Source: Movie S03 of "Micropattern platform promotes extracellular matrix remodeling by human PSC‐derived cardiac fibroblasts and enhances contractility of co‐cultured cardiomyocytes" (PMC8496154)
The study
The authors culture human iPSC-derived cardiac fibroblasts (from line iPS-DF19-9-11T), alone or with iPSC-derived cardiomyocytes, on soft (10 kPa) PDMS carrying printed extracellular matrix, and examine matrix organisation, cell migration, calcium transients and contraction.

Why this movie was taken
It is one of a set filming fibroblasts cultured alone on three Matrigel layouts: an unpatterned monolayer, isolated 30 µm lanes, and a 15° chevron pattern of 30 µm lanes and bridges. This one is the chevron pattern. Cells had been attached for 1 day before imaging. Single panel, greyscale transmitted light (the paper says bright field), with no fluorescent marker; the printed matrix itself is not labelled in this view. The paper states 13 h of time-lapse imaging; 131 frames would make the interval about 6 min, which is inferred, not stated. No clock is printed. Scale bar 100 µm.

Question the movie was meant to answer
How do cardiac fibroblasts behave and move over time on a soft substrate printed with the chevron matrix pattern?

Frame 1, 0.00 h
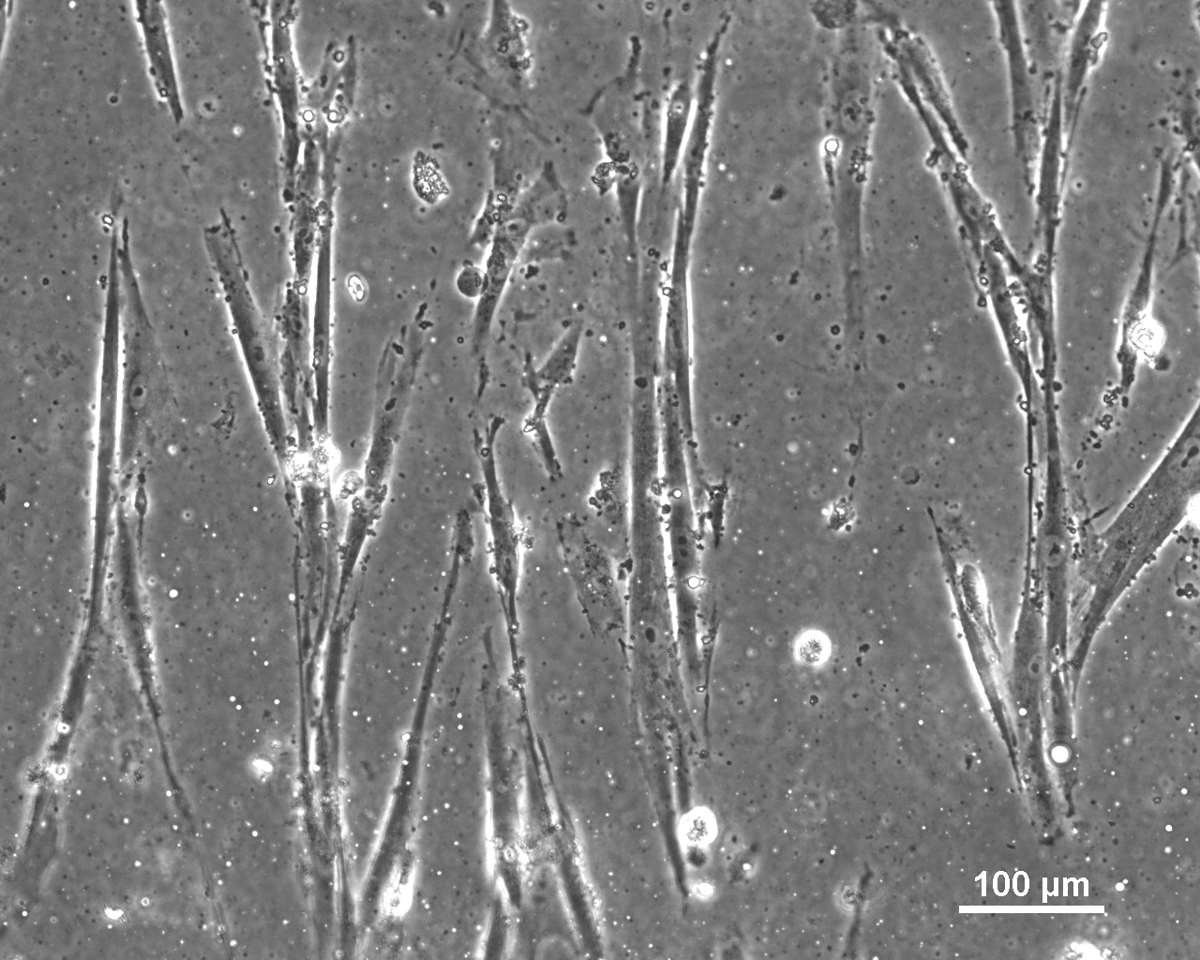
These human iPSC-derived cardiac fibroblasts live on 10 kPa PDMS, a stiffness close to that of heart muscle, and their footholds are limited to printed Matrigel: 30 µm lanes joined by 15° bridges. Fibroblasts generally grip laminin- and collagen-rich matrix through integrins, which couple to actin bundles. Protrusion at one end, myosin contraction and release at the other carry the cell forward, and the bare silicone beside a lane should offer little to hold. The experiment asks whether cells confined this way shuttle along lanes, turn onto bridges where the paths fork, or pull themselves and their neighbours off the pattern.

After a day of attachment, the fibroblasts are already spread and strongly polarised. Many are slender spindles, some apparently 200 µm or longer, lying along the lane axis or tilted slightly from it, with largely empty substrate between them. The printed matrix is invisible here, but V- and Y-shaped meetings of cells probably mark where bridges join lanes. Several cells lie side by side in bundles, so cell–cell contact may reinforce the alignment. One broader cell near a fork leans more steeply and may be stretched between adhesions. A few rounded, phase-bright cells are poorly attached, dying or dividing; a single frame cannot tell which, nor show direction of travel.

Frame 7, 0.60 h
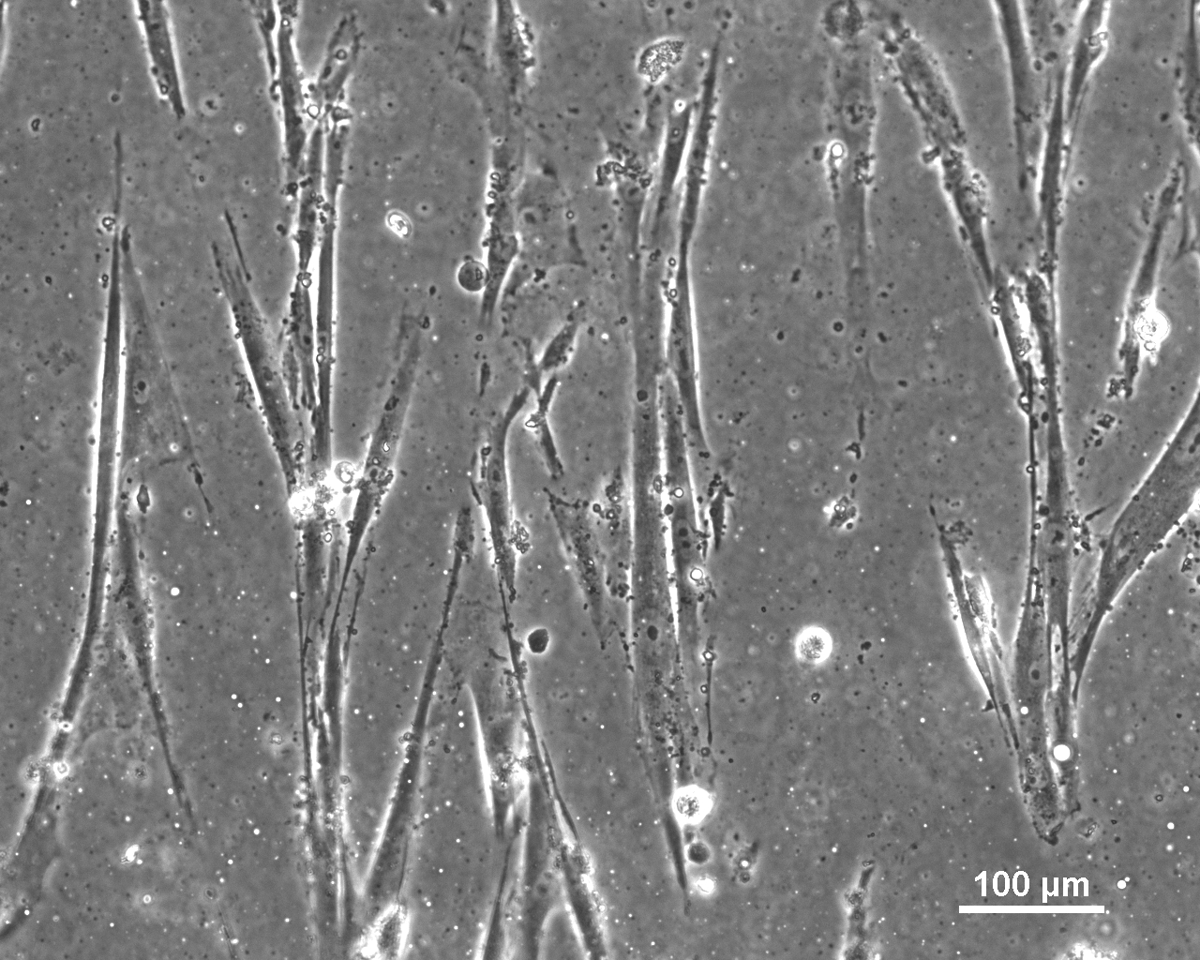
The fibroblasts remodel their ends much faster than they move their bodies: most spindles hold their position and orientation while selected tips probe for new footholds. In the leftmost pair, one cell sends a thin process roughly 60 µm farther along its axis, while its flatter neighbour extends another obliquely into the gap. Actin-driven protrusion followed by integrin anchorage probably underlies both, although such thin tips may exist before they become visible.

The cell in the central fork is the exception, because it already crawls. Its narrow end withdraws, then broadens into a ruffling sheet between two diverging neighbours, consistent with a switch to branched-actin, lamellipodial spreading, while its rear and granular region move about 50 µm toward the apex. Above it, another fibroblast bends its tip to meet an adjacent cell, and a broad cell draws in side protrusions as it slims along its axis. With the matrix unlabelled, the sheet could be on a bridge or off the pattern.

Two compact bodies drift past the fibroblasts, suggesting unattached cells or remnants; another rounded cell stays put without dividing.

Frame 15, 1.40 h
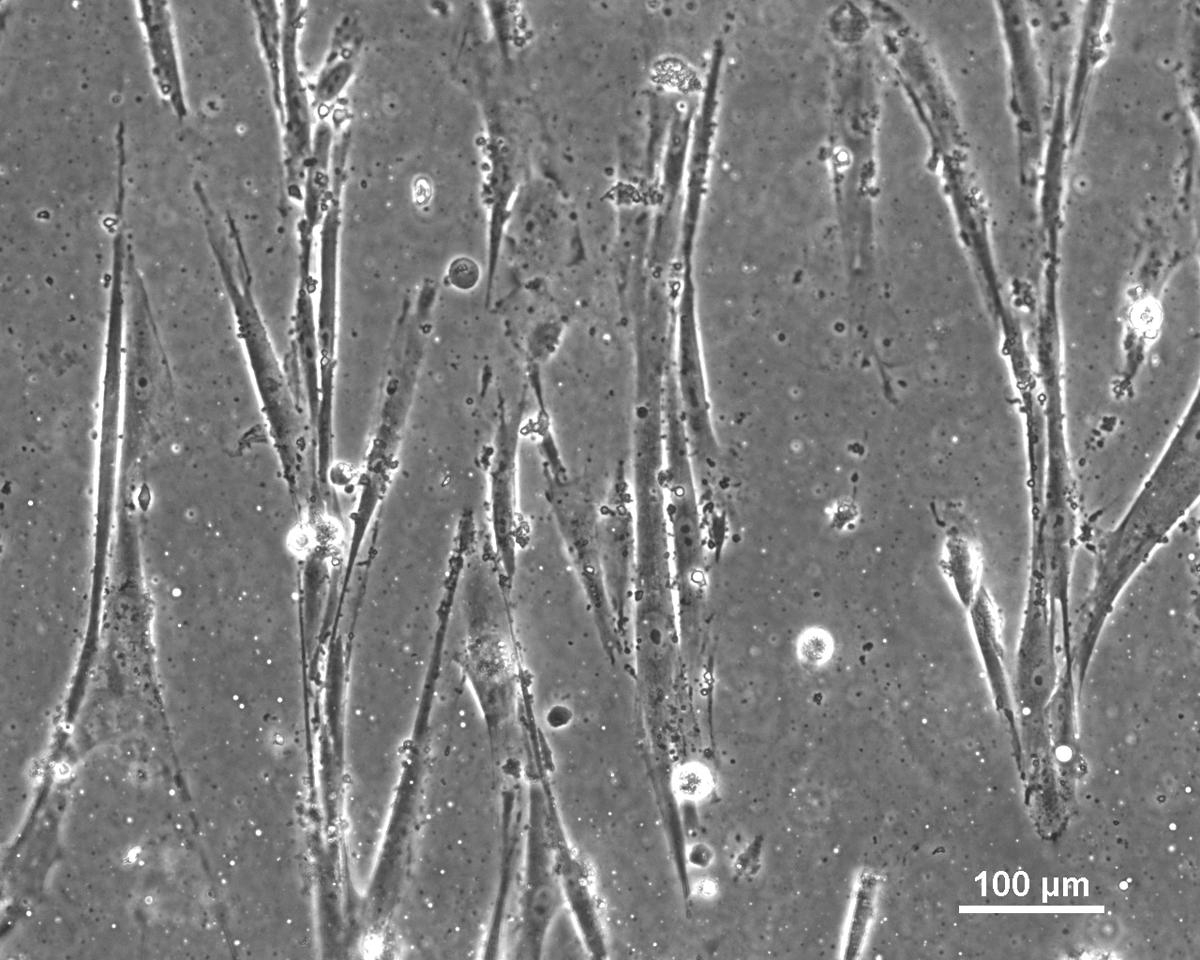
The fibroblast in the central fork keeps moving as a whole cell. The sheet seen earlier is its leading edge, and its granular, probably perinuclear region follows steadily, advancing a further 65 µm or so toward the apex while its rear narrows between its neighbours. This fits front adhesion followed by actomyosin pulling the body forward. The two flanking cells may guide it, or it may be following hidden matrix.

Elsewhere, probing gives mixed results. In the leftmost pair, the oblique process reaching into the gap withdraws by roughly 85 µm, so that foothold did not hold, perhaps because it lay off the matrix. A spindle of the same group snaps its tail at about 0.8 h, leaving a stranded fragment some 35 µm beyond the blunt end, yet by 1.4 h a thin new tail has regrown to that fragment, as if the ground there were still adhesive. The two diverging spindles nearby each lengthen their free tips by about 25–45 µm along their existing axes.

Above the central fork, the bent fibroblast pulls away from its neighbour and straightens, so that contact was temporary. Near the rightmost fork, a spindle gathers into a phase-bright oval with a thin tail; retraction is likelier than mitosis, as no division is visible.

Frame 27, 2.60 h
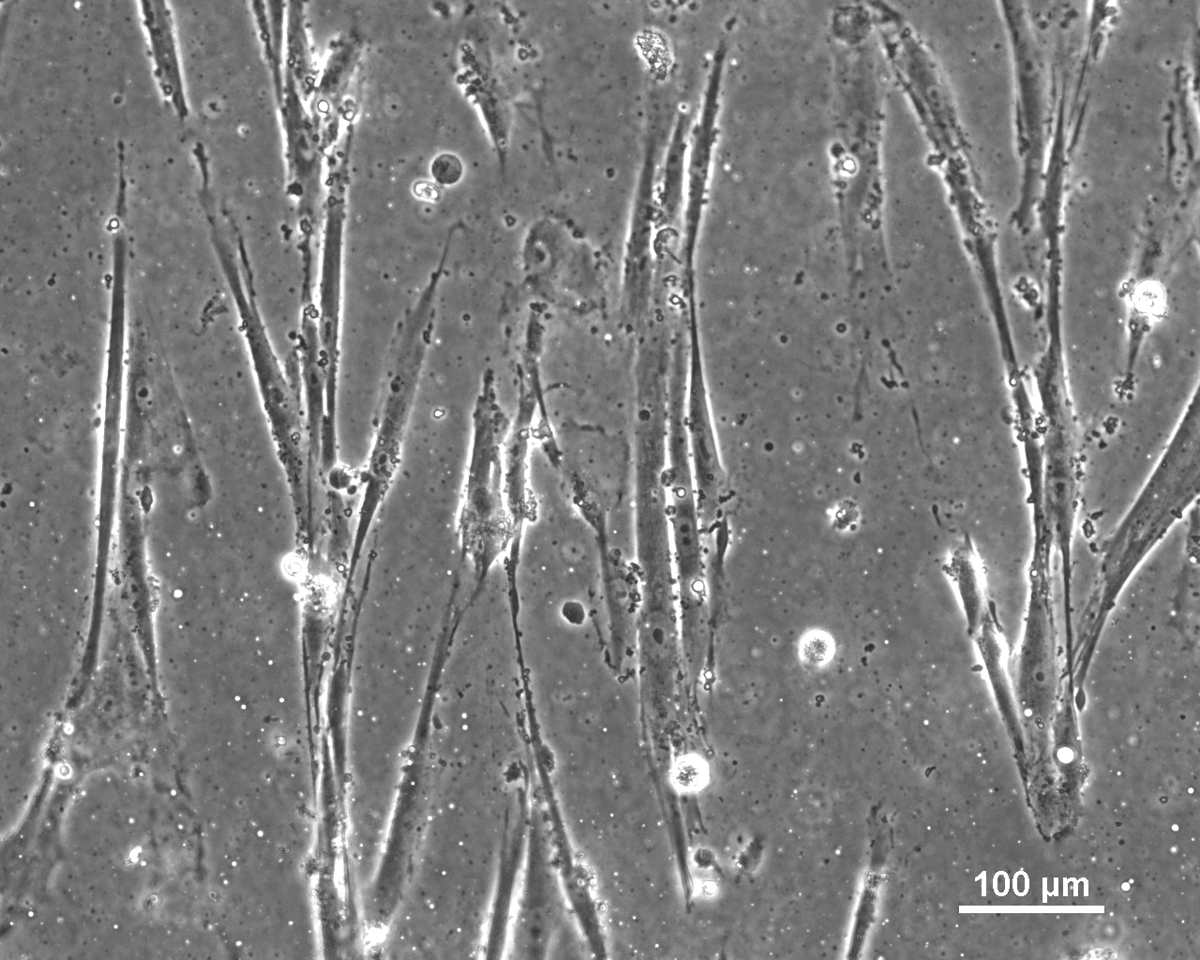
The central fibroblast now completes the step left open earlier: its rear visibly lets go. The tail between the two diverging neighbours shortens into a blunt, phase-bright trailing edge, and the granular body moves about 90 µm toward the apex, fastest at first and slower as it draws alongside the cells there. Loss of rear adhesions under myosin pull would explain this; crowding or a matrix junction may cause the slowing. Thin strands still link its rear to the cells behind. One of them, the left neighbour, first seems to lose its upper tip, then regrows a thin process to the trailing edge.

In the fork to its left, the right-hand spindle turns a blunt end into a tapered protrusion about 50 µm longer, mostly after 2 h, while the left one nearly meets another cell end to end. The leftmost pair again sends a process into the gap, so that withdrawal was not final. At the rightmost fork, the gathered oval lengthens again without dividing, supporting retraction over mitosis.

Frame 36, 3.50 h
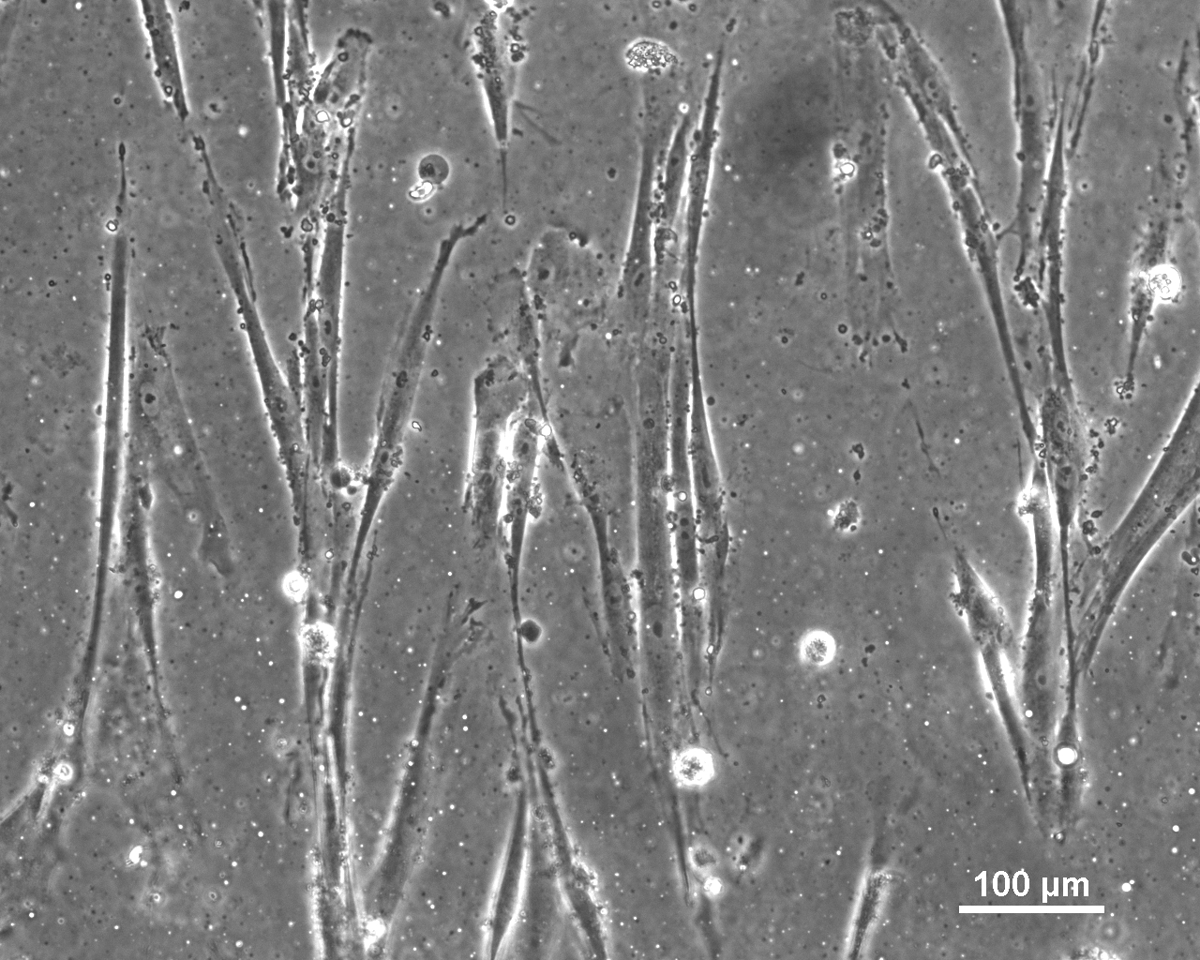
The central fibroblast loses its left-hand tether, but that alone does not free its rear. The strand to the left neighbour parts by about 3 h, yet the granular trailing region hardly moves until 3.2 h. It then advances roughly 30 µm by 3.5 h, splitting into prongs as the cell becomes more phase-bright. Adhesions under the rear probably held it until myosin tension overcame them, so crowding need not explain the earlier slowing. A strand still joins it to the right neighbour. The released left neighbour keeps its position and grows a small forked, ruffling tip, so it has its own footholds.

In the fork to the left, the right-hand spindle's tapered protrusion thickens and gains a ruffled end, as if cytoplasm is filling an anchored extension. Between the leftmost pair, the gap process pushes its tip about 50 µm farther from the apex, holding better than the first attempt. In the rightmost fork, a phase-bright cell end appears to draw back about 70 µm along the shared stem, while the once-gathered fibroblast respreads its blunt tip.

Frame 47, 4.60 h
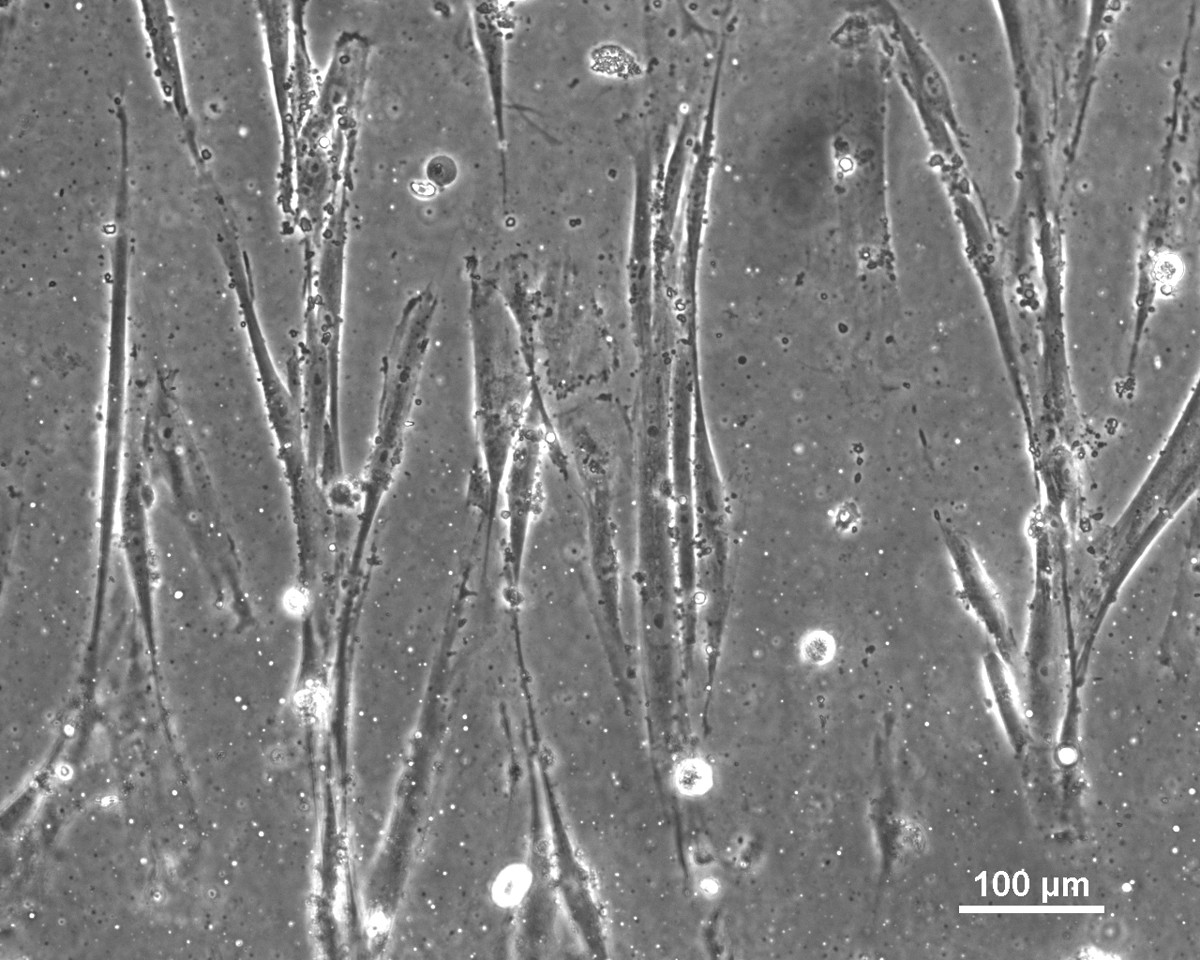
The left neighbour of the central fork shows that its footholds are productive: from about 4 h its forked tip pushes out a thin process that reaches the central fibroblast's trailing edge and thickens by 4.6 h, so the broken contact is probably re-formed. Ahead of that junction, cytoplasm spreads roughly 80 µm toward the apex, mostly by 4 h, consistent with the central cell extending again after its rear let go, although overlapping cells blur ownership.

Below them, a spindle retracts and rounds within about half an hour into a phase-bright oval that has not split by 4.6 h. Mitotic rounding is plausible; detachment or contraction remain possible.

In the fork to the left, the ruffled protrusion withdraws about 60 µm, so my inference that it was firmly anchored was wrong. The leftmost gap process now looks like a separate migrating cell, because both ends shift 30–45 µm the same way. Near the scale bar, another fibroblast advances its tip about 50 µm as its rear withdraws, completing a crawling step.

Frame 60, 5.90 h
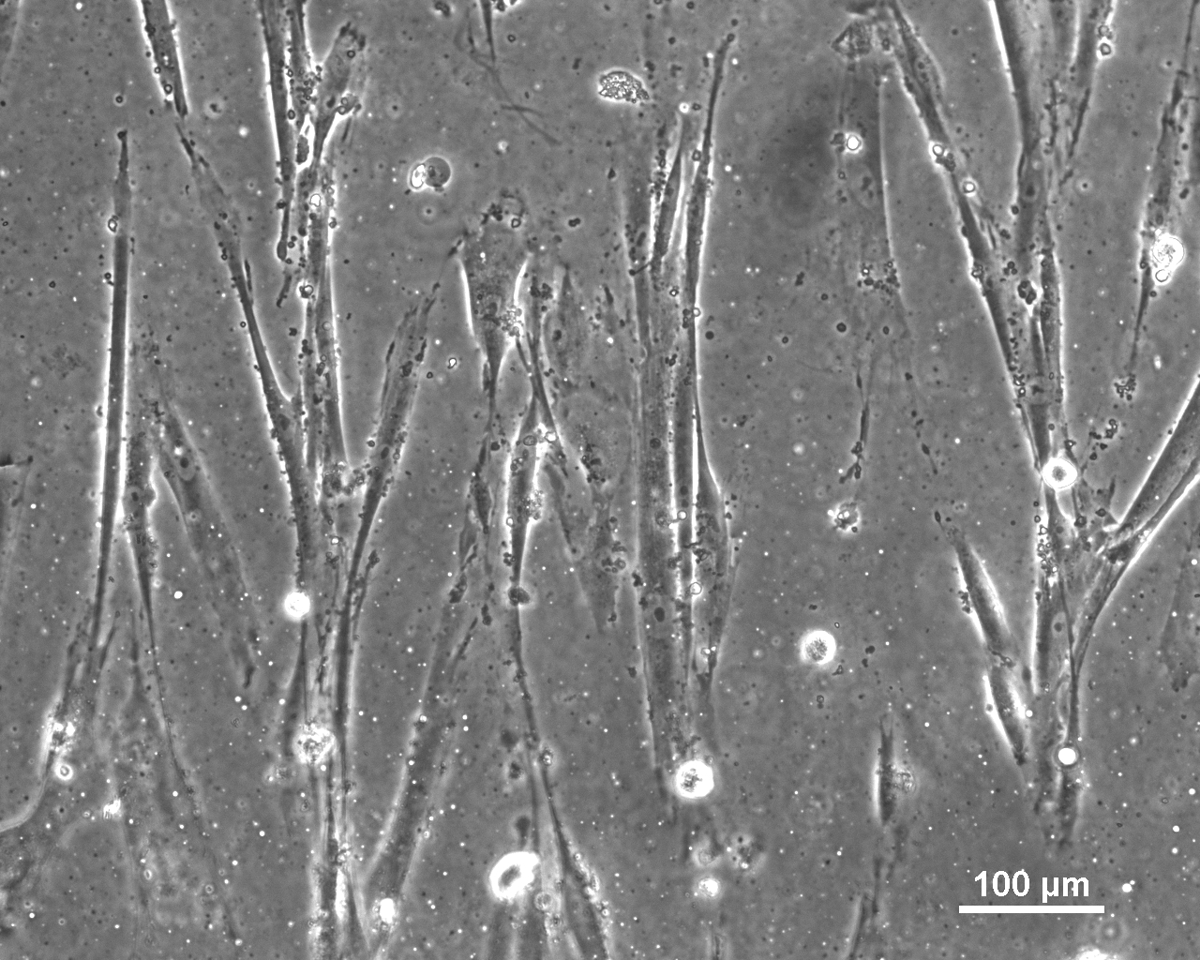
The cells at the central junction now separate into a moving part and an anchored part. The broad, left-hand fibroblast advances its leading edge about 35–40 µm toward the apex and becomes a fan with a tapering tail, which suggests lamellipodial pull against a narrowing rear. The phase-bright spindle beside it keeps its lower end in place, so the rear I assigned to the central cell may be a separate, anchored cell. The left neighbour's process still connects, now stretched thin and lumpy. Late on, a spindle to the right draws its lower end back roughly 50–60 µm.

At the rightmost junction, a fibroblast shortens into an oval by 5.0 h and a sphere by 5.5 h. Mitotic rounding is plausible, but it has not split. The earlier oval, still rounded after 1.3 h and changing shape, now makes ordinary mitosis less likely.

Elsewhere, a flat fibroblast shows two long, thin processes over open substrate, while the leftmost gap cell's tip advances about 40 µm, supporting independent migration.

